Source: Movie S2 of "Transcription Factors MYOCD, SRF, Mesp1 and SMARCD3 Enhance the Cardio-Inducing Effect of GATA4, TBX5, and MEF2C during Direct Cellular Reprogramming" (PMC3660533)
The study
The authors use doxycycline-inducible lentiviruses to overexpress combinations of cardiac transcription factors in mouse embryonic fibroblasts, and test how far the cells take on cardiomyocyte-like features, including gene expression, sarcomere structure, membrane potential and calcium handling.

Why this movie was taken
It belongs to the functional tests. Live fibroblasts in culture received GATA4, TBX5, MEF2C, MYOCD and SRF; the text gives 7 days of induction for this assay. A separate lentivirus makes cells express the calcium sensor GCaMP3 constitutively (brighter when calcium rises). Fluorescence was filmed on an inverted Nikon microscope. One panel: the first frame is greyscale, the last is colour-coded by intensity (dark blue lowest, bright red highest). The caption's "1:05" probably marks where the colour version starts in the file, but this is not explained. Many frames are repeats. No clock or scale bar is visible in the two frames seen; frame interval and scale are not stated.

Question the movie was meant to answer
Does cytoplasmic calcium change over time in fibroblasts given these five factors, and if so, in which cells and with what timing?

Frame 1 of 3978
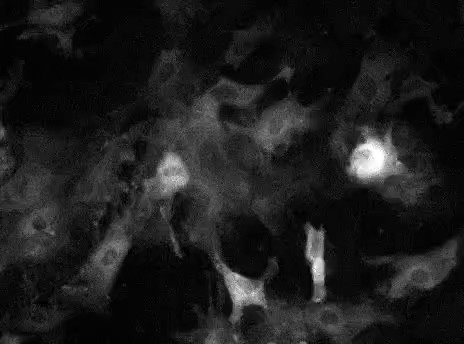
These are mouse embryonic fibroblasts made to express GATA4, TBX5, MEF2C, MYOCD and SRF, regulators that drive cardiac and contractile genes. In a working cardiomyocyte, depolarization opens L-type calcium channels, the entering calcium triggers ryanodine receptors to release more from the sarcoplasmic reticulum, and SERCA and the sodium-calcium exchanger clear it before the next beat. Ordinary fibroblasts lack this coupled machinery, and their calcium rises are usually slower, irregular and IP3-driven. The movie asks whether reprogrammed cells now cycle calcium, and whether they do so repeatedly, one by one or together.

GCaMP3 fills the cytoplasm and appears weaker in the nuclei, which show as dim ovals in several spread cells. Most cells are still broad, flat and fibroblast-like, with dim signal. A few stand out: a compact rounded cell is by far the brightest, a narrow rod-shaped cell is brightest in its middle segment, and a branched cell is moderately bright. These could have raised calcium, but GCaMP3 reports at one wavelength, so more sensor or a thicker cell body would look the same; the rounded cell may also be stressed or detaching. One frame therefore gives no resting level and no evidence of cycling; only changes within the same cell can show that.

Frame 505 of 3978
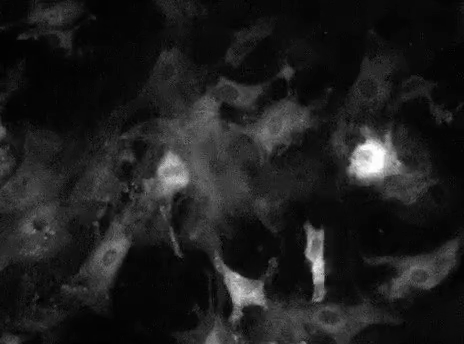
Two kinds of calcium activity run side by side. The broad central cell cycles rhythmically: GCaMP3 signal over most of its thin cytoplasm climbs and falls 13 times, about every 42 frames, each peak roughly half again as bright as the trough. Each rise takes about 10 to 15 frames and each fall about twice as long, as expected if release or entry through channels is quick and removal by pumps and exchangers is slower. Signal over its nucleus lags by about 4 frames; in stem-cell-derived cardiomyocytes calcium likewise reaches the nucleus late, by diffusion from the cytosol [PMC6466844]. Regular whole-cell cycling fits an immature cardiac-type oscillator, but a regular IP3-driven one is not excluded.

Separately, a calcium wave travels. It starts near frame 113 in the widened end of the branched cell's arm, peaks there near 155, passes into a thin strand beside the branched cell by about 135 to 170, and reaches the cell at the lower edge near 210 to 240. There the signal is highest near 400 and still raised now, after the arm has cleared. The ordered delays suggest regenerative release along one thin cell, or through a junction between two. The branched cell's body hardly changes, so the wave probably runs along it without entering it. The central cell keeps its beat as the wave passes. The rounded cell stays bright without cycling.

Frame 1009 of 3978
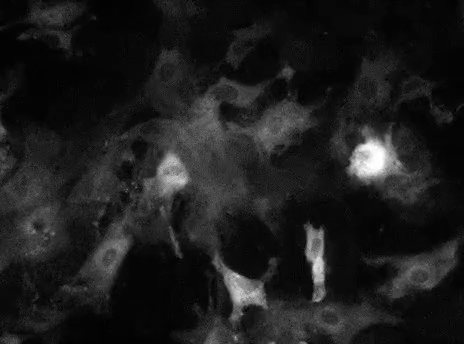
The broad central cell keeps its rhythm, raising and clearing calcium another 11 times, about every 45 frames, with little change in the size of the swing. A beat sustained this long needs stores or entry pathways that refill each cycle, so this is a stable oscillator and not a burst that runs down. Neither the cell's outline nor its neighbours visibly move in time with it, so any contraction is too weak to see.

The wave that crossed the thin strand now finishes. The lower-edge cell, the last to rise, falls to about half of its peak increase by about frame 547 and is near its starting level by about 750 to 800, as pumps and exchangers restore rest. The arm's end and the strand stay quiet throughout, so that system rests for far longer than the central cell does.

The compact cell brightens and dims in step with the central cell, but only by about 8 percent from trough to peak. Overlap with the central cell's thin cytoplasm is the simplest explanation, though coupling between the two is possible. The rounded, rod-shaped and branched cells show no transient, and signal elsewhere does not follow the central cell's beat. Rhythm therefore belongs to this cell and does not spread through the culture.

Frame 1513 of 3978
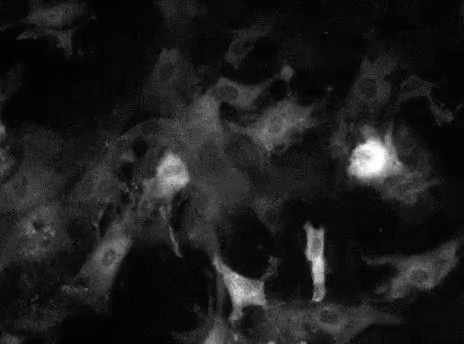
A second calcium wave starts, this time from the opposite end. The lower-edge cell, at rest since its earlier decline, raises calcium abruptly near frame 1317 and is halfway up by about 1325 to 1330. The wave then climbs the thin strand beside the branched cell, passing its middle near 1345 to 1360 and approaching the base of the arm near 1390 to 1415, slower the farther it goes. The lower-edge cell is still raised now while the strand is already clearing, and the arm's widened end has not fired.

The first wave ran the other way, so either end can start one and the path is not one-way. Such a creeping front fits calcium-induced release relayed along a thin cell or across a cell junction; it is much slower than the central cell's near-simultaneous rise. In unstimulated kidney epithelial cells, spontaneous waves also move back and forth between cells, with IP3 receptors shaping them [PMC10750190], so this behaviour need not be cardiac.

The broad central cell meanwhile completes 11 more cycles, about every 43 frames, and does not shift its beat when the wave begins. The branched cell's body and the rod-shaped cell show no comparable transient.

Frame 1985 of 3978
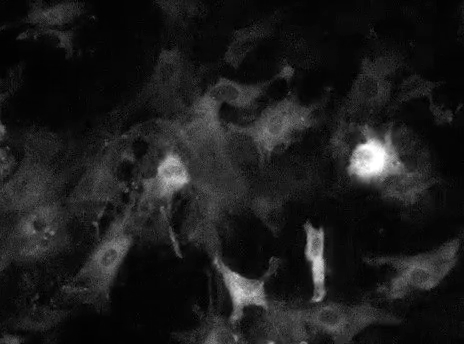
The upward calcium wave reaches the widened end of the branched cell's arm, which fires for the second time. After creeping up the strand, the signal builds around the arm's base; the arm's end then rises sharply near frame 1570 to 1590, peaks near 1618, is half cleared by about 1700 and is near its starting level by about 1800. The lower-edge cell, where this wave began about 250 frames earlier, declines over the same stretch and is near rest by about 1750. The two sites look unrelated if viewed alone, but they are the two ends of one path, fired in reverse order to the first wave.

The delay at the arm's base suggests a narrow neck or a junction between two cells, where calcium must build before the next stretch releases. The sharp rise of the whole widened end, once triggered, argues for regenerative release there and against passive diffusion alone. The branched cell's body again shows no comparable rise, which favours a thin separate cell lying along it.

The broad central cell cycles 11 more times, about every 43 frames, with no visible change in interval as the arm's end fires beside it. The two activities therefore seem uncoupled: one regular, the other rare and travelling. That contrast makes a single shared trigger unlikely.

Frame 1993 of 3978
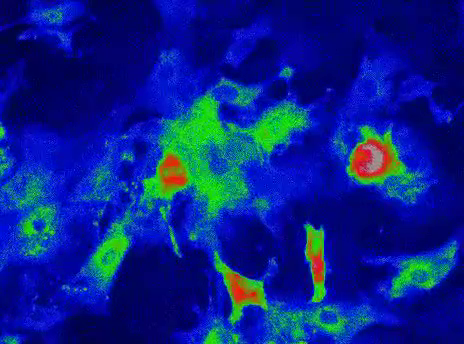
The cells probably did not change calcium together here. The movie has switched to its intensity-coded version, and the state matches the opening better than the moment just before, so the same recording has probably restarted. The broad central cell is suddenly high, as in the first cycle of the opening, although it was near a trough just before the switch. The arm's widened end is low, as before its first wave, the lower-edge cell is near rest, and the rod-shaped cell is again strongest in its middle segment. If so, any cycles or waves that follow are repeats and cannot count as further events.

The coding makes weak signal easier to see. The central cell stands out across much of its thin cytoplasm around a lower, nucleus-like area, as expected at a calcium peak with the sensor largely kept out of the nucleus. The rounded, compact, branched and rod-shaped cells still rank highest. That ranking combines calcium with sensor amount and cell thickness, so cycling must still be judged within each cell over time.

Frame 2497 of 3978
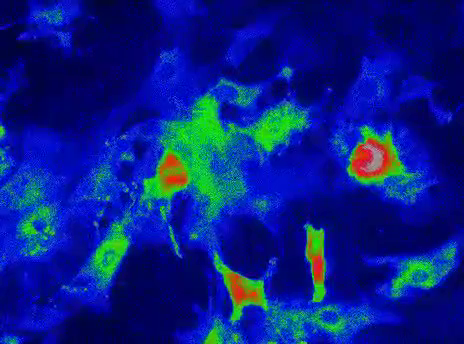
Calcium travels again from the arm's widened end to the lower-edge cell. The arm's end begins to rise near frame 2100, peaks near 2145 and is mostly cleared by 2330, while the strand beside the branched cell brightens after it and the lower-edge cell rises from about 2200 to its highest near 2390. The first wave of the opening had the same sites, order and delays, which strongly supports a replay. This is that wave seen again, not a third one.

The intensity coding refines where it runs. Signal fills the whole arm from its widened tip to where it meets the branched cell, then continues down the thin strand past the body, which hardly changes. That makes a thin cell lying against the branched cell, or two such cells in series, more plausible than a process of the branched cell.

The broad central cell again cycles about every 42 frames, 11 peaks over this stretch after the high state at the restart. The coding shows that its cytoplasm rises nearly together, with no front resolved crossing it, unlike the creeping wave nearby. The compact cell follows faintly, probably through overlap. The rounded and rod-shaped cells show no clear transient.

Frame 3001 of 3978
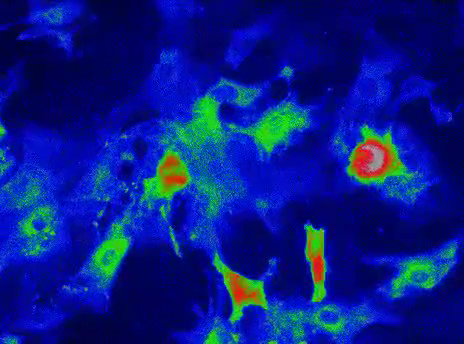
The broad central cell raises and clears calcium about 12 times in this stretch, again roughly every 42 to 45 frames. Signal spreads across most of its thin cytoplasm at each peak and drops back at each trough, while its outline holds and most neighbours stay level, so these are real calcium swings and not changes in thickness or illumination. Moments taken from different phases of this beat could look like one slow dip and recovery, but the calcium swing is fast and repeated.

The swing is graded inside the cell. It is proportionally strongest in the cytoplasm beside the nucleus on the side away from the compact cell, and weaker and later over the nucleus, as expected if calcium enters the nucleus from the cytoplasm and little sensor is there to report it. The cytoplasm itself rises within a few frames, which fits release or entry at many sites together, though a fast front could escape this sampling.

The lower-edge cell returns to rest after its wave, and the arm and strand stay quiet, as in the first pass. The compact cell varies slightly with the central cell, probably because the two overlap. These are replayed cycles and add no new events.

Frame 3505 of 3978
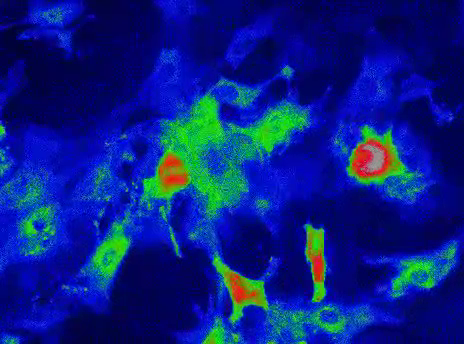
The lower-edge cell starts the second wave again. Its signal is low until about frame 3305, rises abruptly, and spreads up the thin strand toward the base of the branched cell's arm by about 3400, leaving the arm's widened end quiet for now. Site, direction and delay match the first pass, so this is the same wave replayed. The strand's later brightening means that the signal travels; it does not rise everywhere in the cell at once.

The broad central cell meanwhile completes about 11 more cycles, each a quick rise and slower fall over roughly 42 frames, and is climbing toward another peak now. At each peak the nucleus shows as a lower-signal area in the brighter cytoplasm. Release or entry and removal therefore alternate quickly and regularly in this cell, which is unlike the long, rare event beside it. A regular beat is what an immature cardiac-type oscillator would give, but IP3-driven release can also repeat regularly, and nothing here blocks either pathway.

The central cell does not change its interval as the wave starts, which argues against a shared trigger. The compact cell follows the central beat weakly, again consistent with overlap.

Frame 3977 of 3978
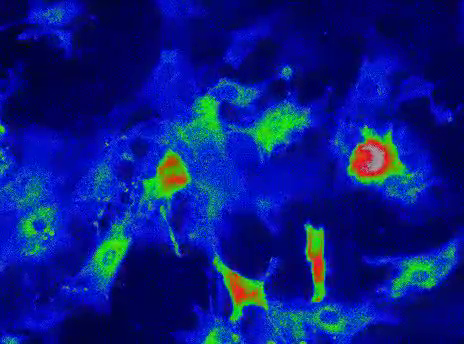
The broad central cell beats on to the end, with about 11 more calcium cycles here, each about 42 to 45 frames long. Its outline holds and its neighbours are not tugged in time with it, so calcium cycles without visible contraction. In other work, reprogrammed embryonic fibroblasts with a related factor set were seen beating from day 11 [PMC3935923], so these cells may simply be early; the comparison is indirect because factors and conditions differ.

The wave that climbed the strand arrives at the arm's widened end, which rises near frames 3560 to 3580, peaks near 3610 and is mostly cleared by about 3740, while the lower-edge cell declines. This repeats the first pass and counts once. The arm's end fires as the last stop of that wave, so its timing is set by the strand and not by the central cell, which keeps its interval.

Across the recording, one cell cycles regularly and one thin path carries two waves in opposite directions, while most cells stay near their starting level. That answers which cells change calcium and in what pattern. It does not show contraction or beating coordinated between cells, and without comparison cells it cannot show that the five factors caused either behaviour.

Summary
In these five-factor fibroblasts, calcium entry or release raises cytoplasmic calcium, and pumps and exchangers lower it; GCaMP3 reports the balance. The intensity-coded half (from about frame 1990) replays the first half about 1,990 frames later, so each event counts once.

The broad central cell is a steady oscillator. It raises and clears calcium 46 times in one pass, every 43 frames on average, with a quick rise and slower fall. Its cytoplasm rises nearly together, and signal over the nucleus lags by about 4 frames.

A second system runs along the branched cell: the arm's widened end, a thin strand and the lower-edge cell. The first wave starts in the arm's end near frame 113 and reaches the lower-edge cell near 210 to 240. The second starts in the lower-edge cell near 1317, slows along the strand and fires the arm's end near 1570 to 1590. Between waves the path is quiet. The branched cell's body shows no comparable rise, and the central beat does not change interval when the arm's end fires. The compact cell follows the central cell weakly, probably through overlap. The rounded and rod-shaped cells show no clear transient.

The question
Yes: cytoplasmic calcium changes over time, in a few cells and with two distinct timings. The central cell cycles regularly from start to end (peaks at 8, 50, 92, 134 and onward to 1961). The strand system fires rarely, as two waves in opposite directions (113 to 240, and 1317 to 1618). Other cells do not follow the central beat, so rhythm does not spread through the culture, and most cells stay near their starting level.

Rate is known only in file frames. If the caption's 1:05 marks the switch, one central cycle lasts about 1.4 s of playback, but playback may not be real time. Without untreated cells or channel blockers, the movie cannot show that the factors caused the changes or that the mechanism is cardiac.

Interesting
1. The same path carries waves both ways, slowing near the arm's base. One thin cell with a narrow neck, or two cells joined by gap junctions, would do this; that a wave travels is nearly certain, one cell or two is open. A membrane label would show the boundary, gap-junction block would test the relay, and ryanodine or IP3-receptor block would identify the source.

2. The central cell's rhythm continues without visible movement of its outline or neighbours. Calcium cycling may develop before working sarcomeres, or contraction may be too weak to see. The regular cycling is nearly certain, its meaning is not. Traction-force imaging with α-actinin staining of the same cell would test contraction; L-type channel, ryanodine and IP3-receptor blockers would test whether the oscillator is cardiac.

3. When the central cell dims, the region at its upper end stays bright and swings little. That part is probably an overlapping cell that does not cycle, or is thicker, with moderate confidence. A ratiometric calcium sensor with optical sectioning would distinguish them.

